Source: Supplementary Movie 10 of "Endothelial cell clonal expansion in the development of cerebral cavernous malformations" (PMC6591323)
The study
The authors use mouse models and cultured endothelial cells to study how vascular malformations of the brain arise and grow after loss of the gene Ccm3, and how Ccm3-null and wild-type endothelial cells affect each other.

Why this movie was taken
It is a wound-healing (gap) assay with two cell types. Immortalised mouse lung endothelial cells were seeded on the two sides of an ibidi silicon insert and grown to confluence; imaging began immediately after the insert was removed. Ccm3+/+ (wild-type) cells express LifeAct-EGFP (green, right side at the start); Ccm3-/- cells express LifeAct-mCherry (red, left side at the start). LifeAct labels filamentous actin. Single panel, live confocal imaging at 37 °C and 5% CO2. The printed clock (hours:minutes:seconds.milliseconds) runs from 0 to about 16 h 22 min, which works out at about 2 min per distinct frame. Scale bar 50 µm.

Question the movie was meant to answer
How do cells of the two genotypes move after the insert is removed, and does the shape or behaviour of either type change during the recording?

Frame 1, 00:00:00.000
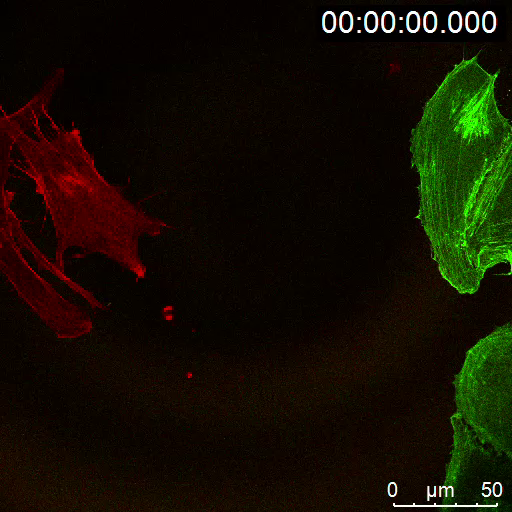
Two groups of endothelial cells, which in a vessel would form one continuous sheet, face each other across an empty strip left by the insert. Endothelial cells normally hold each other through VE-cadherin junctions tied to actin. When an edge is freed, they usually polarise toward the space, push out Arp2/3-driven lamellipodia, pull with actomyosin, and stop when they meet neighbours. CCM3 is an adaptor that, in other work, works with CCM2 and with GCKIII kinases. Its depletion in other endothelial cells increases ROCK-dependent stress fibres and makes junctions discontinuous, although studies disagree on whether RhoA activity itself rises (PMC6276190), and loss of CCM proteins favours mesenchymal traits (PMC4644374). The assay asks how null and wild-type cells advance, and whether either changes the other when they come close.

At the start the two are still more than 100 µm apart at their nearest, so no direct contact is visible here. The wild-type cells are broad and well spread, with LifeAct marking long parallel stress fibres, many running along the free edge, and closely apposed borders: a tensioned, still largely unpolarised front. The Ccm3-null cells are narrower and angular, joined by thin strands with gaps between them, and pointed protrusions already reach into the space. Their stress fibres look sparser, though a dimmer mCherry reporter could hide some. This loose, spiky form fits a mesenchymal-like state, but one frame cannot show motility.

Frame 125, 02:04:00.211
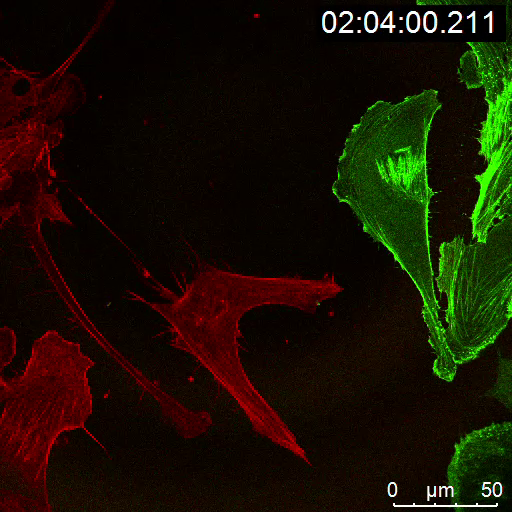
Both genotypes have moved into the gap, the Ccm3-null cells faster and more individually. The leading null cell moves its body about 80 µm in two hours. From about 20 min it keeps two arms at its front, which suggests that neither protrusion wins control of polarity, while thin strands stretch back toward the cells it is leaving. Another null cell draws out into a process over 100 µm long. A null cell arriving behind is broad with clear stress fibres, so my earlier impression of sparse fibres does not hold for all null cells.

The facing wild-type cell advances its edge by roughly 40 µm. Its edge-parallel fibres thin, a ruffled, probably Arp2/3-driven lamellipodium replaces them, and its rear becomes a smooth, actin-lined, probably contractile arc. Small openings along its neighbour's border widen into a gap, leaving them joined only near its narrow tail. This began with the null cell about 75 µm or more away, so the free edge alone could explain it, though secreted cues remain possible. They are now about 25 µm apart, still without visible contact.

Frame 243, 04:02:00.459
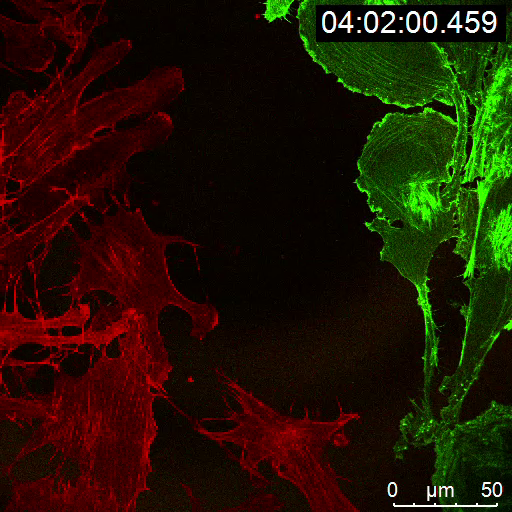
The facing wild-type cell reverses its polarity and returns to its neighbours, so the earlier break in the sheet was temporary. By 02:24 its actin-lined rear arc breaks into a ruffled lamellipodium; the old front briefly persists, then withdraws to spikes by 03:24. Rac activity has probably shifted to the former rear while contraction collapses the old front. By 03:04 it meets its wild-type neighbours along a border with small openings, then spreads a fan along the sheet, its tail drawn out thin. Restored adhesion may stabilise this polarity, but contact cannot have triggered it, because the turn came first.

The null cell's arm comes within roughly 15 µm without visible contact and shortens by 03:04; later it regrows. Its body moves about 65 µm, largely along the gap. A soluble cue or spontaneous repolarisation could explain the wild-type turn. Another wild-type cell advances as a broad fan, so there is no general retreat. Following null cells remain linked by strands across holes.

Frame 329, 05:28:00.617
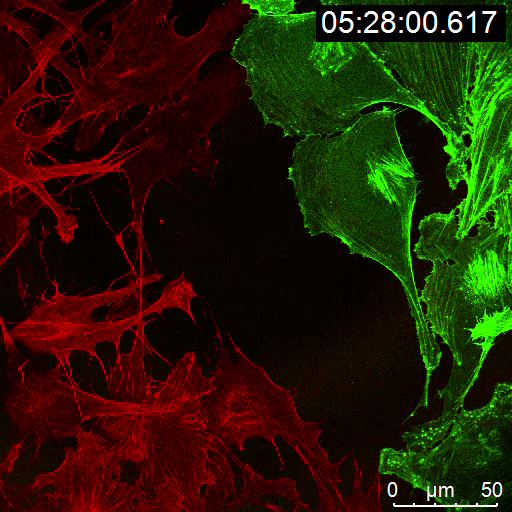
The wild-type cell repolarises again, leaving the neighbours it had just rejoined and entering the gap. By 04:32 it has absorbed its old spiky front and spreads as a disc with one thin tail. From 04:44 its side facing the sheet peels off into a smooth, actin-lined arc with fine retraction fibres, probably actomyosin-driven, while its front advances about 33 µm. Homotypic adhesion therefore did not hold its polarity, as I had suggested, and its move toward null cells argues against lasting repulsion by a soluble cue. It stays alongside the fan-shaped wild-type cell, which advances similarly and also draws out a tail.

The first apparent contacts between genotypes now form. Near 04:40 the two-armed null cell, now a spiky body that has drifted only about 35 µm, touches the wild-type cell beside the tail's end with a pointed process; by about 05:14 other null cells meet the fan cell's front. At the first, the wild-type edge gains roughly 15 µm as the null border recedes, so there is no wild-type collapse yet. A broad null cell follows the two-armed one, its body moving about 80 µm, with thin strands spanning the hole behind it.

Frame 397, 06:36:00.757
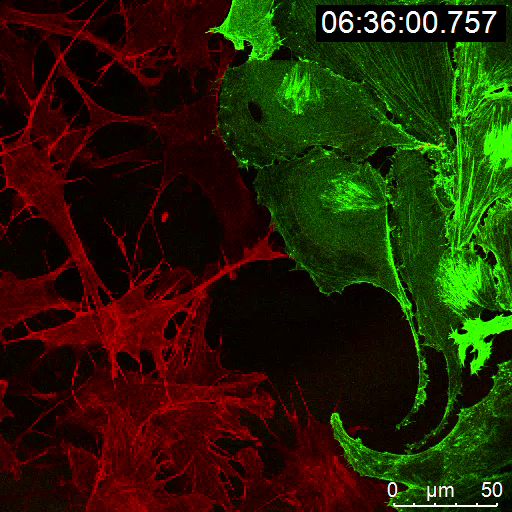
The wild-type cells now refill the space opened by their leaders, while contacts with Ccm3-null cells multiply. A follower extends a lamellipodium about 35 µm into the hole behind the disc-shaped leader and presses against its actin-lined rear arc, nearly closing the hole by 06:36. The leader's departure therefore did not leave a lasting break; free space alone could have prompted the follower. The two leaders also close most of the space between them, leaving small openings along their border.

A null cell extends an arm roughly 45 µm and touches the disc cell near 06:24, then the arm thins, perhaps under tension. Another null lamella spreads along the wild-type fronts. Neither leader collapses or recoils, so contact has not yet produced obvious repulsion. The fan cell acquires an apparent opening through its thin lamella, possibly a transcellular tunnel or a vacuole. Nearer the first contact, a wild-type cell draws out a curved, pointed arm beside null cells; whether they induce this elongation is still unclear.

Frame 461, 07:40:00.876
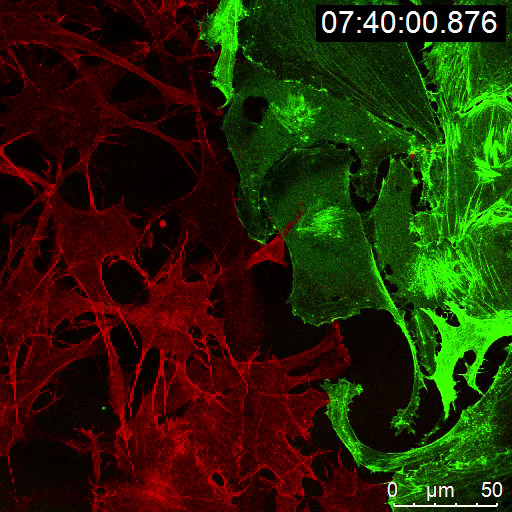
The disc-shaped wild-type leader turns along the gap, toward the free space still left. Its lamellipodium advances about 15 µm there, while its side against the Ccm3-null arm becomes concave from about 07:20. That fits local suppression of protrusion at the contact, but the fan cell also pushes a lamella about 35 µm between it and the null border, so crowding by a wild-type neighbour is an alternative. The null arm ends in a spike overlapping the disc cell, without collapsing it. Another null arm extends roughly 35 µm and reaches the leader's new front by 07:40.

Other wild-type cells are becoming elongated: one at the far end of the border draws out a narrow process beside null cells, and the curved arm grows a ruffled tip. However, a strongly LifeAct-expressing wild-type cell also extends spiky processes among wild-type neighbours, so null contact is not required. The hole behind the leader partly reopens, and the fan cell's opening widens to about 12 µm without stopping its migration.

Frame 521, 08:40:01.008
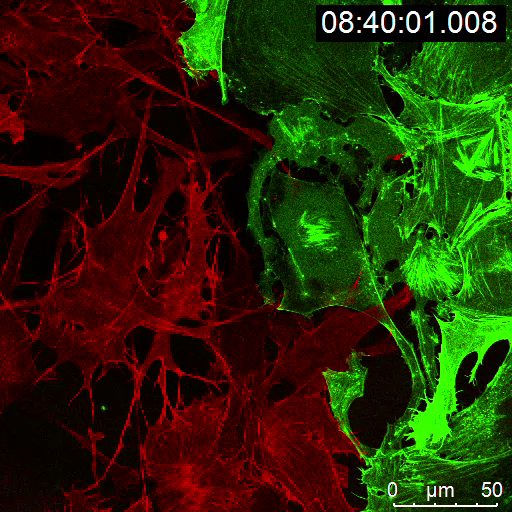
The wild-type leaders stop advancing where Ccm3-null cells press on them, the clearest sign so far that contact alters their behaviour. The disc-shaped leader's ruffled front persists until about 08:00, then becomes smooth, actin-lined concave arcs by 08:10 as the null arm broadens against it. Protrusion has probably given way to actomyosin tension between the remaining adhesions. The null arm does not stop: its tip advances about 40 µm, overlaps the leader's margin and tail, and reaches a wild-type cell behind them. Which cell lies on top is unclear.

The fan cell withdraws its null-facing upper edge by roughly 20 µm, steadily at about 0.5 µm per minute from about 07:46 to 08:25, leaving a narrow strip beside the disc cell. A long null process meets this edge only near 08:00 and follows it without changing its speed, so its touch did not start the retreat, although another null lamella already lay alongside. The earlier opening does not visibly tear: it shrinks and closes by about 08:16 as the edge sweeps past, much as transcellular tunnels reseal in other endothelial cells (PMC5490010). By 08:30 new holes open near the disc cell, and the null process's tip enters one. Not every null protrusion wins: the spike on the disc cell withdraws by 08:00. The curved wild-type arm keeps its tip at the null border while its base thins to a strand.

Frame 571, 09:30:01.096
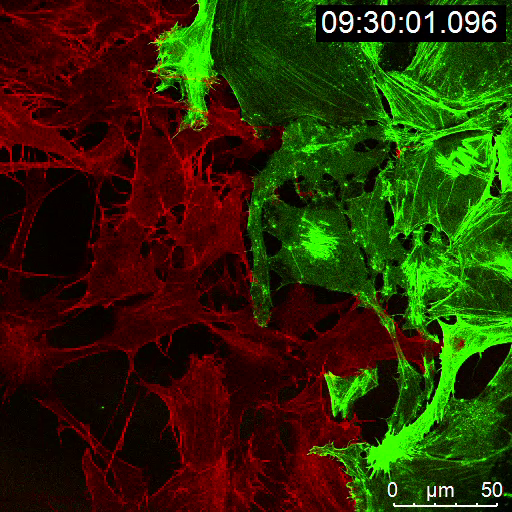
Wild-type cells at the border with Ccm3-null cells become spikier and more elongated, and now push in among them. The wild-type cell at the far end of the border loses its thin tail by 08:48, then extends a ruffled arm about 20 µm along the border and spreads spikes over null cells. Lower along the border, a wild-type process reaches roughly 25 µm into null territory, and the strongly LifeAct-expressing cell stretches its arm a similar distance toward it. This resembles a mesenchymal-like change, probably with stronger actin bundling and weaker junctional restraint, but actin and shape alone cannot show a fate switch.

The curved arm's thinning base is no longer visible by about 09:12, leaving its tip apparently severed, or else a small cell that released its tail.

Null cells fill most of the remaining border space; one body moves about 30 µm along the gap. The disc leader's concave edge retreats roughly 10 µm as a null lamella crosses its tail, consistent with continued suppression. The fan cell's strip instead lengthens slightly along null cells, so responses differ.

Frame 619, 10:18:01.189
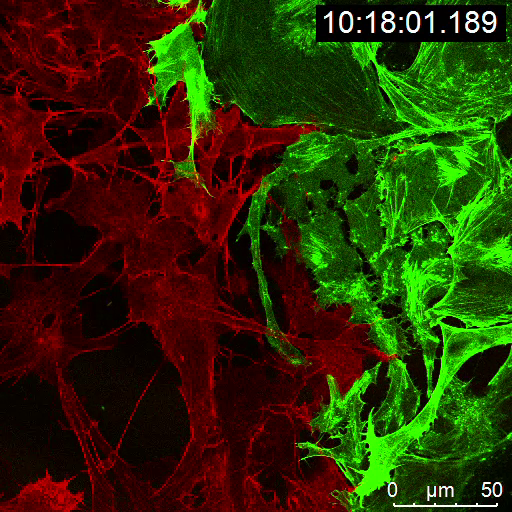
The disc-shaped wild-type leader starts protruding again beside Ccm3-null cells, turning its own tail into a front instead of staying pinned. Between 09:38 and 09:46 its smooth concave edge becomes ruffled and its tail starts widening; its opposite side then withdraws roughly 15 µm and null lamella fills the space, while its central actin cap hardly moves. Rac-driven protrusion has probably shifted to the tail, as in contact-induced repolarisation, although spontaneous turning is possible. Suppression by contact was therefore not lasting. The null arm does the opposite: its tip first gains about 25 µm across the strongly LifeAct-expressing wild-type cell by about 09:42, holds there, then from about 10:00 recedes about 40 µm as the leader's tail spreads beside it. Wild-type protrusion could be displacing the arm, or the arm could simply have failed to adhere.

Elsewhere wild-type elongation increases. The fan cell's strip thins and its broad tip advances almost 30 µm over null territory, while the far-end cell draws out a roughly 35 µm process with a ruffled tip and thin neck. This strengthens the mesenchymal-like resemblance in shape. The separated curved-arm tip stays spiky and active, which favours a small whole cell over a fragment, without proving it.

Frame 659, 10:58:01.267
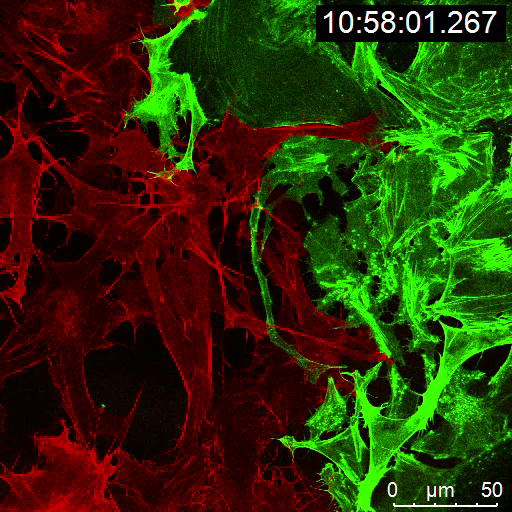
The wild-type border cells become more elongated and interlace with Ccm3-null cells, while a null process wedges between two wild-type cells. The far-end wild-type cell extends a second arm from about 10:32, which by 10:52 reaches the tip of its first, leaving a small opening between them. Its mass shifts toward the null side and its upper body thins, so it seems to be migrating among null cells rather than merely reaching over them.

Mostly between 10:24 and 10:38, the null process advances roughly 25 µm along the border above the fan cell, broadens at its tip, then stalls. Weak wild-type adhesion there would ease its entry.

The fan cell's holes merge into a lobed gap and its null-facing side retreats about 15 µm, while its strip thins and extends a similar distance toward spiky wild-type cells. Tearing under contractile tension is likely. The disc leader's widened tail narrows again into a fibre-rich process, so its repolarisation produced no lasting broad front.

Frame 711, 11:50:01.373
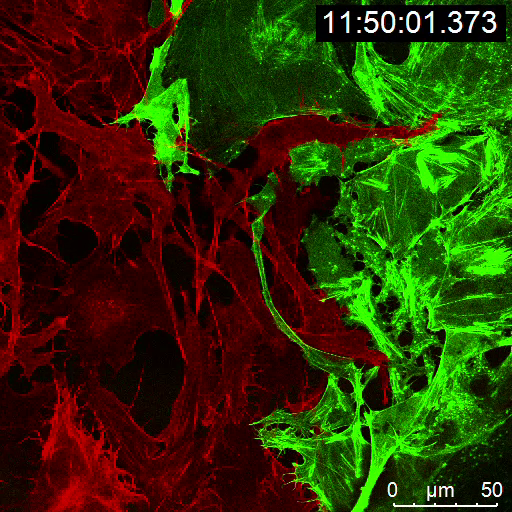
A Ccm3-null cell migrates bodily between two wild-type cells, so the stall I noted was only a pause. Its tip resumes by 11:08 and advances about 30 µm, while its broad body follows and only thin strands and a new opening remain behind. The large wild-type cell above bows away with an actin-lined margin: weak wild-type adhesion and null-cell pushing are both plausible.

The fan cell continues to come apart. Its hole deepens, a fibre-rich patch persists beside the null cell, and by 11:50 its long strip appears separated, with a spiky upper end and a widened foot against spiky wild-type neighbours. Tension probably broke a thin bridge, though an unseen membrane link could persist.

Elongation is not one-way: those lower wild-type cells spread broad, ruffled lamellae about 14 µm into null territory, mainly after 11:24. The far-end wild-type cell keeps a stalk-like body, but its two arm tips separate again. The null cell beside it extends an arm about 20 µm away from it.

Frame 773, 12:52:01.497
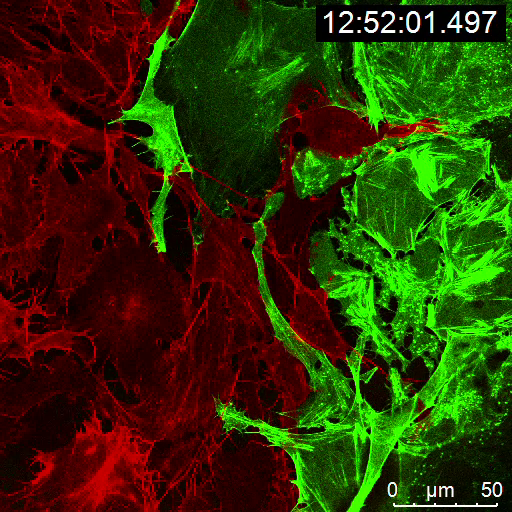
Wild-type cells at the border again trade broad fronts for narrow arms, so the ruffled spreading of the lower cells was temporary. By about 12:32, one lower lamella has become a pointed process, its spiky tip now roughly 20 µm deeper among Ccm3-null cells. The far-end cell closes the opening between its arms and, from about 12:04, pushes out a small ruffle that becomes a thin, roughly 30 µm process. Leading-edge protrusion with contraction behind it probably draws out these shapes, but LifeAct cannot establish a mesenchymal switch.

The fan cell's strip widens and spreads its lower foot beside the lower wild-type cells, so it is active rather than a passive torn remnant.

The invading null cell's body becomes more compact, its tip gains little, and it extends a lamella over or under the large wild-type cell. That cell spreads about 20 µm into space behind it, which weakens the idea of sustained repulsion. Other null cells close the large hole in their territory by about 12:20.

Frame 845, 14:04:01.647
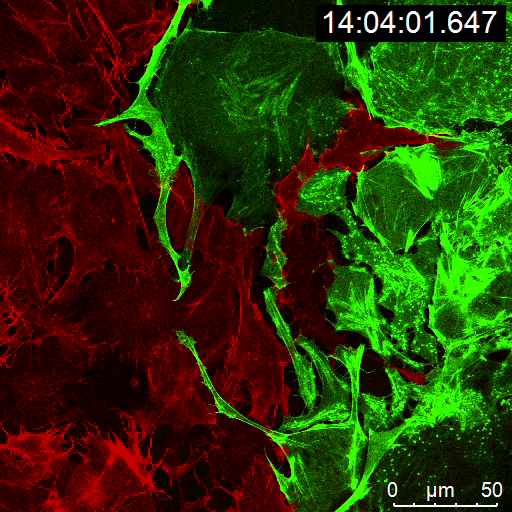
Wild-type border cells are thinning further, with two now sending long processes through Ccm3-null territory. The lower cell's spiky arm turns along the border and its tip travels about 40 µm, mostly before about 13:28, drawing the shaft into a fine neck. The far-end cell's process gains about 25 µm. Continued tip protrusion while the shaft narrows under tension would explain both. Beside it, the large, dimmer wild-type cell narrows part of its own margin into a fibre-lined process that runs parallel and ends close to the same tip, so even this broad cell becomes locally elongated; it may be using its neighbour as a guide. This strengthens the mesenchymal-like resemblance, though lineage markers are still needed.

The fan cell's strip withdraws its upper end roughly 30 µm, and its foot splits into narrow prongs. A small wild-type piece above lengthens into the vacated path.

The invading null cell pulls its lamella off the large wild-type cell, mainly after 13:28. Its body becomes narrow and spindly as it shifts about 20 µm deeper, and the wild-type cell's margin is exposed or advances behind it. Null invasion is therefore not steadily displacing wild-type cells.

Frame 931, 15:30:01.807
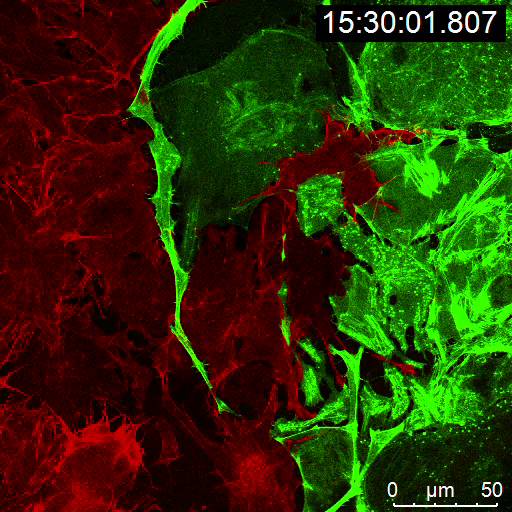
Two elongated wild-type cells meet tip to tip within Ccm3-null territory and form a continuous cord. The far-end cell's process and the lower cell's arm come together between about 14:32 and 14:44; by about 14:50 the arm's fine neck has parted from its parent cell, and its new end then draws back, leaving a gap of roughly 15–20 µm. Adhesion at the new contact probably held while contraction and null-cell traction broke the neck, though a small separate cell releasing its tail would look similar. The far-end cell also pulls in its side spike, and the large wild-type cell's fibre-rich process closes up against its shaft.

The invading null cell turns from a spindle into a broad, spiky cell. It withdraws its leading tip about 20 µm but, from 14:18, wedges a lobe between two wild-type cells, whose actin-lined border bows inward. Null invasion therefore does displace wild-type margins locally.

By 15:00 the fan cell's strip thins into a broken line between null cells, either breaking up or being overlapped by them.

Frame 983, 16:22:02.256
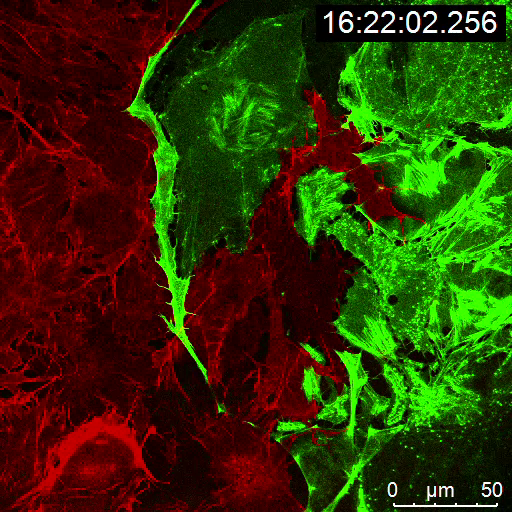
The Ccm3-null invader now probes several directions instead of driving one front. It pulls back its old leading tip by roughly 20 µm and raises a lobe along the large wild-type cell until about 15:56, which then partly recedes. Its lower lobe spreads, collapses to spikes by 15:48, refills near 16:04 and ends concave, only about 12 µm ahead. Such cycling probably reflects Rac-driven spreading followed by contraction, without one dominant front.

The wild-type cord persists, but its lower end narrows and by about 16:10 appears to break, leaving a small piece roughly 10 µm beyond the shaft. Its upper part thins while its middle thickens and regrows spikes, so cell mass is probably gathering there under tension. The large wild-type cell beside it keeps its fibre-rich process along the cord but stays broad overall and advances its lower edge roughly 10 µm, so contact with null cells does not elongate every wild-type neighbour equally. The fan cell's strip is reduced to specks.

A null cell away from the border replaces spikes with a smooth actin arc, probably contractile. The movie supports lasting, uneven, mesenchymal-like wild-type elongation; this recording alone cannot show that null cells induce it or that cell fate has switched.

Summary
Endothelial cells migrate by pushing out actin-rich lamellipodia and pulling in their rear, while junctions hold neighbours together. After the insert was removed, Ccm3-null cells entered the gap faster and more individually, trailing thin strands (by 02:04). Wild-type leaders advanced with broad fronts and repolarised repeatedly, once back to their neighbours (02:24–04:02) before re-entering the gap.

Apparent contacts between genotypes began near 04:40 and multiplied by 06:36 without immediate collapse. From about 08:00, one wild-type leader replaced ruffles with smooth concave arcs under a null arm, but ruffled again by 09:46, and the arm then withdrew about 40 µm. After about 09:30, several wild-type border cells became narrow and spiky and interlaced with null cells. A null cell moved bodily between wild-type cells (11:08–11:50).

By about 14:44 two wild-type processes had joined into a cord, which parted from the lower cell and persisted among null cells, losing its lower end by about 16:10, while the fan cell's strip broke up or was covered. Local protrusion, contraction and weak adhesion probably explain these shapes.

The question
The movie answers this partly. It clearly shows both genotypes filling the gap, null cells as loose, strand-linked migrants and wild-type cells first as broader fronts (00:00, 06:36). It also shows a lasting change in some wild-type cells: they become spindly and spiky and enter null territory (09:30, 12:52, 16:22). Null cells keep changing between spiky and broad forms, with no comparable lasting switch.

The elongation resembles a mesenchymal change, but LifeAct reports actin, not identity. Its timing after contact suggests an influence of null cells. The companion recording of closed gaps (Supplementary Movie 11) supports this: wild-type cells facing wild-type cells keep a mostly compact border with short spikes, whereas those facing null cells hold processes about 70–90 µm long. That is one field of each, so it does not separate contact from secreted cues, and here a strongly labelled wild-type cell was already spiky among its own kind by 07:40.

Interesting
First, a fan-shaped wild-type cell opens a hole about 12 µm wide in its thin lamella (06:36–07:40), which closes by 08:16 as the edge retreats past it; separate holes then open beside the disc cell (08:30), merge (10:58) and precede fragmentation. Transcellular tunnels in other endothelial cells open when RhoA-driven contraction falls, are limited by an actomyosin cable and usually reseal (PMC5490010). So either relaxation of an over-thinned lamella or tearing under tension could explain the later holes. I am confident of the sequence, not the mechanism. Membrane dyes and z-stacks would show whether the holes cross the cell, and ROCK inhibition should enlarge tunnels but relieve tearing.

Second, the most elongated wild-type cells often have the strongest LifeAct signal, while a dim neighbour beside the final cord stays broad overall (16:22). Thickness could brighten narrow cells, high LifeAct could alter actin, or the cells could differ in state. The association is imperfect: the fan cell's strip was only moderately bright, and the dim neighbour also drew out a fibre-rich process along the cord (14:04). Sorting by reporter level, or adding a cytosolic volume marker, would separate these.

Third, LifeAct puncta are conspicuous in several late wild-type cells (12:52, 16:22). Podosomes are one possibility, since TGF-β induces them in other endothelial cells; microvilli or vesicle-associated actin are others. My confidence is low. Staining for cortactin and Tks5, matrix-degradation assays and TGF-β receptor inhibition could tell.

